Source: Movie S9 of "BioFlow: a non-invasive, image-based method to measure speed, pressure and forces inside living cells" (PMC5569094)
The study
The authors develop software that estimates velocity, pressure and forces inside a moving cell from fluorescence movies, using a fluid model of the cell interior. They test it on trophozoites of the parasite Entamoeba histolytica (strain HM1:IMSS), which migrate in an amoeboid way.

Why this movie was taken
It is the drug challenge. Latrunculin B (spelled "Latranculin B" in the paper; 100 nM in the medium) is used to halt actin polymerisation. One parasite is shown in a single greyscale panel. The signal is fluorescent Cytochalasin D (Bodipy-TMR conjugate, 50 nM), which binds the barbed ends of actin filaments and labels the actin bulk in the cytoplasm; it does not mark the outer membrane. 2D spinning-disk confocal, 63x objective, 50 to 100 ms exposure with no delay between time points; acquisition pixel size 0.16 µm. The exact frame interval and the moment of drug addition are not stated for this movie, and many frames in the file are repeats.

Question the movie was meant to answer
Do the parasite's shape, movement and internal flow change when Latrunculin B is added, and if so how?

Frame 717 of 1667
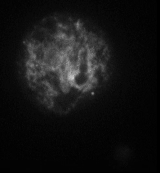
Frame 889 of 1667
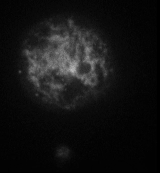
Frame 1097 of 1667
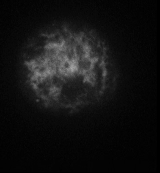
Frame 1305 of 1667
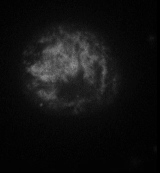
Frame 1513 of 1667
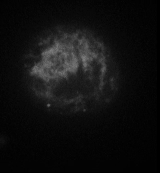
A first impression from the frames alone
The contracted, concave flank may become a very slow bleb that leaves an old cortex behind. Seen: around the former notch the labelled edge is thin and nearly straight at 717. It later bows out and becomes diffuse, and a long labelled strand emerges inside the rounded outline by about 951-1097 with faint patches outside it. Inference: probe-poor cytoplasm may have slowly filled space outside an old cortical layer, so the strand would be an abandoned cortex or actin scar. Known: blebbing amoebae can leave the old cortex behind as a bleb expands and normally rebuild a new one. Here a dense new cortex never appears, as expected if actin renewal is limited. This would mean pressure-driven expansion did not cease but became slow and lost its repair step. Rotation of a deeper layer into the section is the main alternative.

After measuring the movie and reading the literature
Rounding amoeba's inner strand: probably tilt, not bleb
In the one drug-treated amoeba filmed, the hollow side fills out and a bright strand shows inside it, but that side brightens while the opposite side dims, which fits the cell tilting or shifting through the imaging plane better than a slow blister leaving its old skin behind, although one plane cannot settle it.

What cannot be tested comes first: this is one drug-treated cell in one optical plane, without a membrane marker, so neither a bleb nor a tilt can be proved.

The seen part is solid. The hollow flank fills out: at row y=88 the edge moves from x=102 to 122 between frames 481 and 1306, though nearby rows also move 3-7 pixels. A strand becomes visible inside; its upper part is present at frame 718 and its lower part appears at 976-1000. The claim that no labelled edge returns is only half right: outer patches reach about 70% of strand brightness, without a continuous rim.

The first reader's explanation is a slow bleb leaving an old cortex. Three results argue against it. All 7 of 7 points followed on strand and outer edge brighten together, half-rise at frames 988-1009. At the same time 12 of 15 brightening boxes lie on this flank and 20 of 20 dimming boxes lie on the upper or left side, as a tilting or shifting body would give. And internal landmarks are turning or leaving: the large void is lost by 667-718 and the rear vacuole fades by 1306, while left and right textures move oppositely.

Several results go against my own reading. The flank did not become sharper as it brightened. Detrended correlations between strand and outer edge range from 0.26 to 0.84. Area is flat by one threshold but grows 5% by two others. The upper strand did lie near the former margin and stayed put. My argument that an abandoned cortex must fade rests on 1 line-resolved bleb in an untreated cell; a coarser test on 10 automatic picks, about 8 distinct and not all blebs, showed the old outline brightening instead.

I therefore hold a changed optical section during rounding at about 0.58, in-plane shift with actin gathering at 0.22, and the slow bleb at 0.15. Internal actin aggregation and a spherical shape under this drug and dose are reported for this species; actin scars from blebs, and blebs favouring concave flanks, are reported in Dictyostelium. Nothing here is established as new.

The paper reports rounding and immobility, shows the strand unlabelled in Fig. 6a, and does not discuss the flank. Its Fig. S1 shows that out-of-plane flow occurs in such recordings. Volumes with a membrane dye would decide.

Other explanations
A. Slow bleb leaving an old cortex without repair: about 0.15. For: the upper strand (y=72) was about 5 px inside the level-25 edge at 718 and stayed put while the halo moved out 116 to 123; the step at 960-1050 is local to this flank. Against: an outer labelled rim appears; the lower strand was about 10 px inside the level-12 edge before it appeared; opposite side dims in step. The 'old cortex must fade' argument is weaker than I first claimed. In 1 line-resolved S4 bleb the old edge at x=102-104 (126-142 grey) is gone by frame 172 and a rim forms by 166-169. But in 10 of 10 automatically picked S4 outline advances (about 8 distinct; not all blebs) the mean of a band along the old outline rose over the first 3 frames and stayed at or above its starting level. That coarse measure mixes filling with the edge, so brightening alone does not exclude a bleb.
B. In-plane shift and passive rounding, with real gathering of filaments: about 0.22. Latrunculin B is reported to aggregate actin inside this amoeba. It explains unchanged sharpness and the opposite-side dimming, less well the lower strand brightening almost in place.
C. Bleaching, gain or threshold artefact: about 0.05. Total signal falls smoothly, and the rise is in raw values at 7 of 7 points.
D. Debris or medium flow pushing the cell around 960-1050: a possible trigger of the shift, not separable.

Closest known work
Nearest opened: PMC5986921 (passages), E. histolytica in 100 nM latrunculin B for 15 min becomes more spherical and actin aggregates inside; same strain, drug and dose, but the passages describe no live bleb or scar. PMC5532237 (passages): Dictyostelium blebs favour concave regions and leave an F-actin scar that is degraded while a new cortex forms; same geometry as proposed, no latrunculin. PMC4632591 (passages): model of old and new cortex. PMC12699424 (abstract only): old cortex degraded as a new one forms. What would be new, if A were true, is only the slow rate and the persistence of the old layer under the drug; this movie does not establish it. Searches returned no such report.

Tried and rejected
Fixed-centre radial kymographs mixed drift with edge motion; replaced by lab-frame rows and registered versions. A dark stripe at about 960 was a normalisation effect of debris. Rim width was too noisy to use. Strand position against earlier outlines was ambiguous: inside for the upper part, at or just outside for the lowest tip. Fixed-box intensities could be fooled by sideways motion, so I re-measured following the local peak. A sharpness test did not support a focus change. Extending the S4 control from 1 event to automatic picks did not reproduce old-edge fading, so I lowered my confidence. Simple rigid rolling does not fit.

